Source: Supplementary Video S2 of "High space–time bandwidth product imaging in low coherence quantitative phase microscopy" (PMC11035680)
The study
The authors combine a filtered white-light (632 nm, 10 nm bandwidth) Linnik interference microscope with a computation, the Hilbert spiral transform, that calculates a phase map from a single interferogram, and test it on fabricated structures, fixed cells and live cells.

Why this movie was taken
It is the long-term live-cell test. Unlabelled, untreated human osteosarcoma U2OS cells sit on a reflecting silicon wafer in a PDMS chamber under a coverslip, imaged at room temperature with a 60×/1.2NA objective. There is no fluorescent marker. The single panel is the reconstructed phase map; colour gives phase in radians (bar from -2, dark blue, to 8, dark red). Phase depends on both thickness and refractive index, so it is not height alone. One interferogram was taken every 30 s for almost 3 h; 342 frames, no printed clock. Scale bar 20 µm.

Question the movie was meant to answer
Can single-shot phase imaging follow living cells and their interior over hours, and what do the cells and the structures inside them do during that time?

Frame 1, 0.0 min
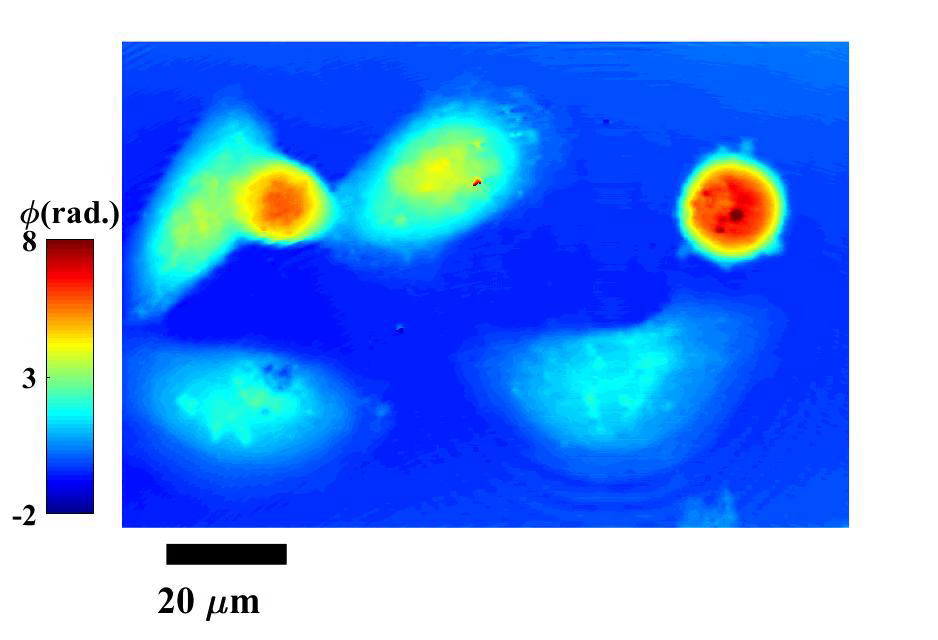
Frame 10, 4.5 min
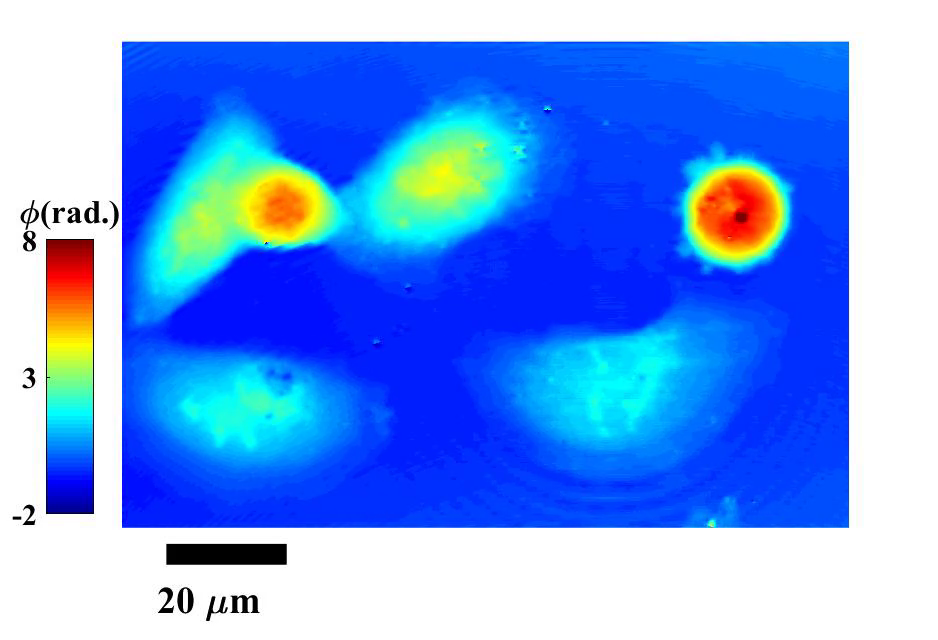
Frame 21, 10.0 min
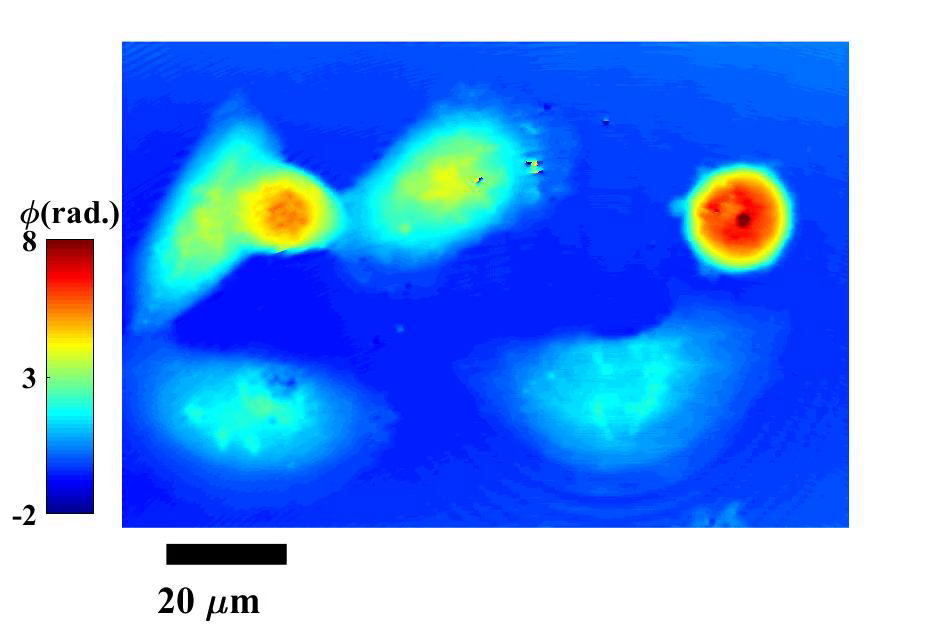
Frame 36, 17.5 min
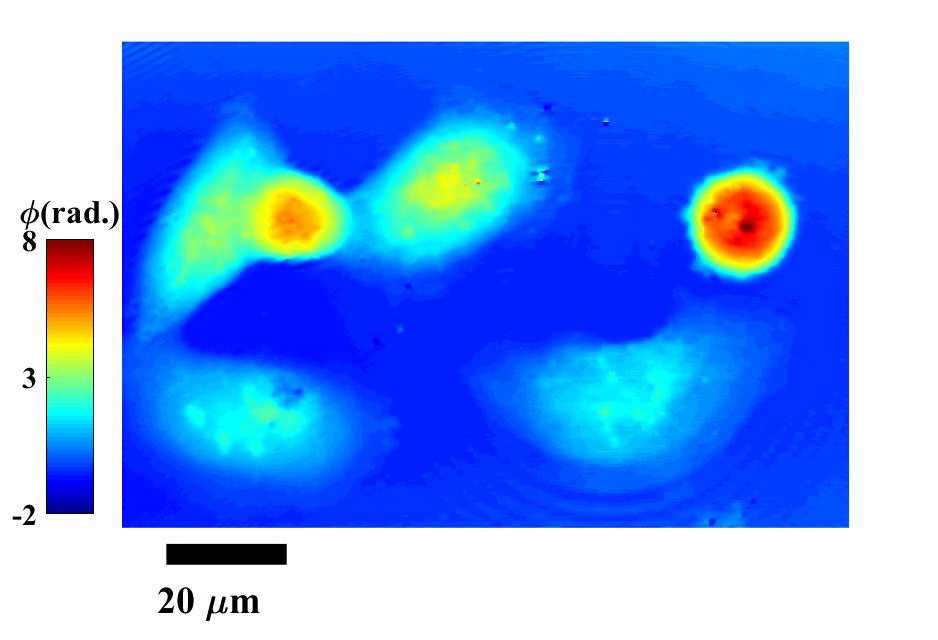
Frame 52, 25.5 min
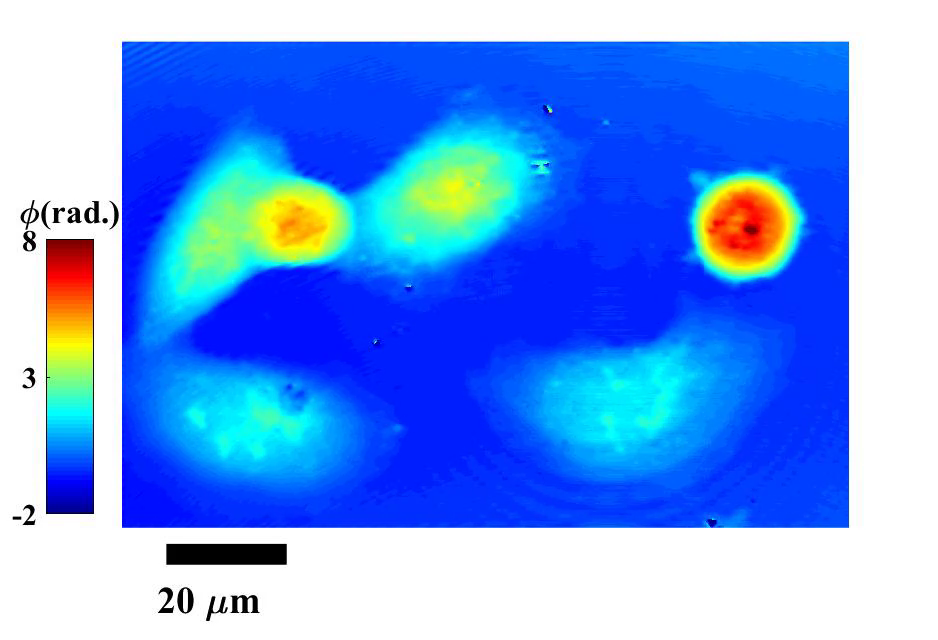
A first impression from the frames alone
The attached rounded cell and the elongated cell may be one cell, with a flattening nuclear dome and a broad lamella. Seen: the rounded body starts as a compact dome and ends as a barrel-shaped dense region beside a broad, mottled sheet. The elongated part shows no convincing dense nuclear centre of its own late in the movie, and I see no clear seam between the two as definite as the seam toward the central cell. The notes found that both parts thin while their joint integrated phase falls only about 8%. Established: the nucleus and cell body flatten when an adherent cell spreads. Inference: this could be one cell relaxing its nuclear dome as its lamella advances, giving five cells in view rather than six. A rounded cell lying over or tightly against a neighbour, including a recently divided daughter, remains possible.

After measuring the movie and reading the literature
Two touching cells likelier than one, unproven
In the one pair seen in the one field filmed, a flattening rounded body and the elongated body beside it look somewhat more like two touching cells than one, because the elongated body begins with its own dense clumped centre and a faint valley lies between them, but without a DNA or membrane marker this cannot be settled.

The question is whether a compact dome and the elongated body beside it are one cell with a relaxing nuclear dome, or two neighbours. There is one such pair in one unlabelled field. The tests that would decide it, a DNA dye and a membrane marker, cannot be run on this movie.

The shape change is real. The rounded body's peak phase falls from 6.2 to 3.5 rad while its area grows by half. The joint integrated phase falls 2%, not 8%, within the range of the four other cells.

Does the elongated body have a centre of its own? Early, yes: its oval core is 1.51 times its surroundings, like the nuclear regions of the two flat neighbours, 1.56 and 1.32. It holds bright clumps that keep their pattern for 20 minutes nearly as well as the lower-left nucleus, and better than a lamella. But the core fades to 1.15 late, against 1.36 and 1.41, so the first reader's remark about the late movie is fair. That the clumps are nucleoli is inferred; holography does show nucleoli in U2OS.

Is there a border? A valley of median depth 0.25 rad lies between the parts in all 342 frames, far shallower than the 2.15 rad border with the central cell. I recover it from the raw interferograms by another method, so the published reconstruction did not create it. It is unusual but not unique: 79 of 1440 random lines inside three single cells were as deep and as continuous. Prominence and length do not separate it from internal texture either, and the traced line is lost at the end.

Phase bookkeeping turned out weaker than it first looked. Each part keeps its phase within about 10%, but so do arbitrary halves of single cells, and a nucleus flattening in place would too. Two facts still lean towards two cells: the joint object would hold 1.43 times the phase of the largest other cell, and its early outline is notched, with solidity 0.80 against at least 0.95 elsewhere.

I put two touching cells at about 65%, one binucleate or large cell at 16%, one mononucleate cell at 14%. Overlap and unequal sisters are versions of the first. The cause of the flattening is untested.

The source paper shows the pair in Fig. 6 without comment. Flattening of a dense body during spreading is established by phase imaging, as is nuclear flattening at constant volume. What remains is an uncertain cell count.

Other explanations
1. One mononucleate cell with a flattening nuclear dome and a lamella (first reader): about 14%. For: shallow valley, weak late centre, joint phase constant, nuclear flattening known. Against: early dense centre in the supposed lamella, high joint phase, notched early outline.
2. One binucleate or unusually large cell: about 16%. For: explains two clumped fields, high joint phase and a weak valley. Against: very unequal domes (6.2 vs 4.0 rad) and the early notch. Not excluded.
3. Valley is an artefact or chance texture, number of cells undetermined: about 5%. Against: recovered by a second method; but both methods share the same fringes, and 5.5% of random lines match it.
4. Overlapping cells, or unequal sisters from an earlier division: subtypes of the two-cell reading. No division is recorded; a projection cannot separate overlap from contact.

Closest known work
Nearest: PMC7463699 (opened), quantitative phase imaging of spreading Rat2 fibroblasts: compact high dry-mass density, then flattening. Same: dome flattening in phase. Differs: identified single cells freshly spreading on fibronectin.
PMC8730821 (opened): review of nuclear flattening at constant nuclear volume during fibroblast spreading. Same: the mechanism in the one-cell reading. Differs: not phase imaging of a touching pair.
PMC11169520 (opened): holography detects nuclei and nucleoli in adherent cells including U2OS, checked by fluorescence. Same: bright clumps in the nucleus. Differs: stained confirmation, which is missing here.
PMC11035680 (source, opened).
Left as new: nothing general, only an uncertain cell count for this field.

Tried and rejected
Valley present in 342/342 frames as proof of a border: rejected, since internal lines show valleys in up to 325/342 frames. Topological prominence: does not separate the pair's valley from internal bumps. Ridge length: equally long valley inside the central cell. Separate conservation of phase in the two parts as proof of two cells: rejected after halves of single cells proved equally constant. Late concentration of phase: absent early. Script failure at a check was fixed in a check (119 px = 20 um). Searches 17-19, 21-23, 28 and 29 gave nothing closer by title and opening.

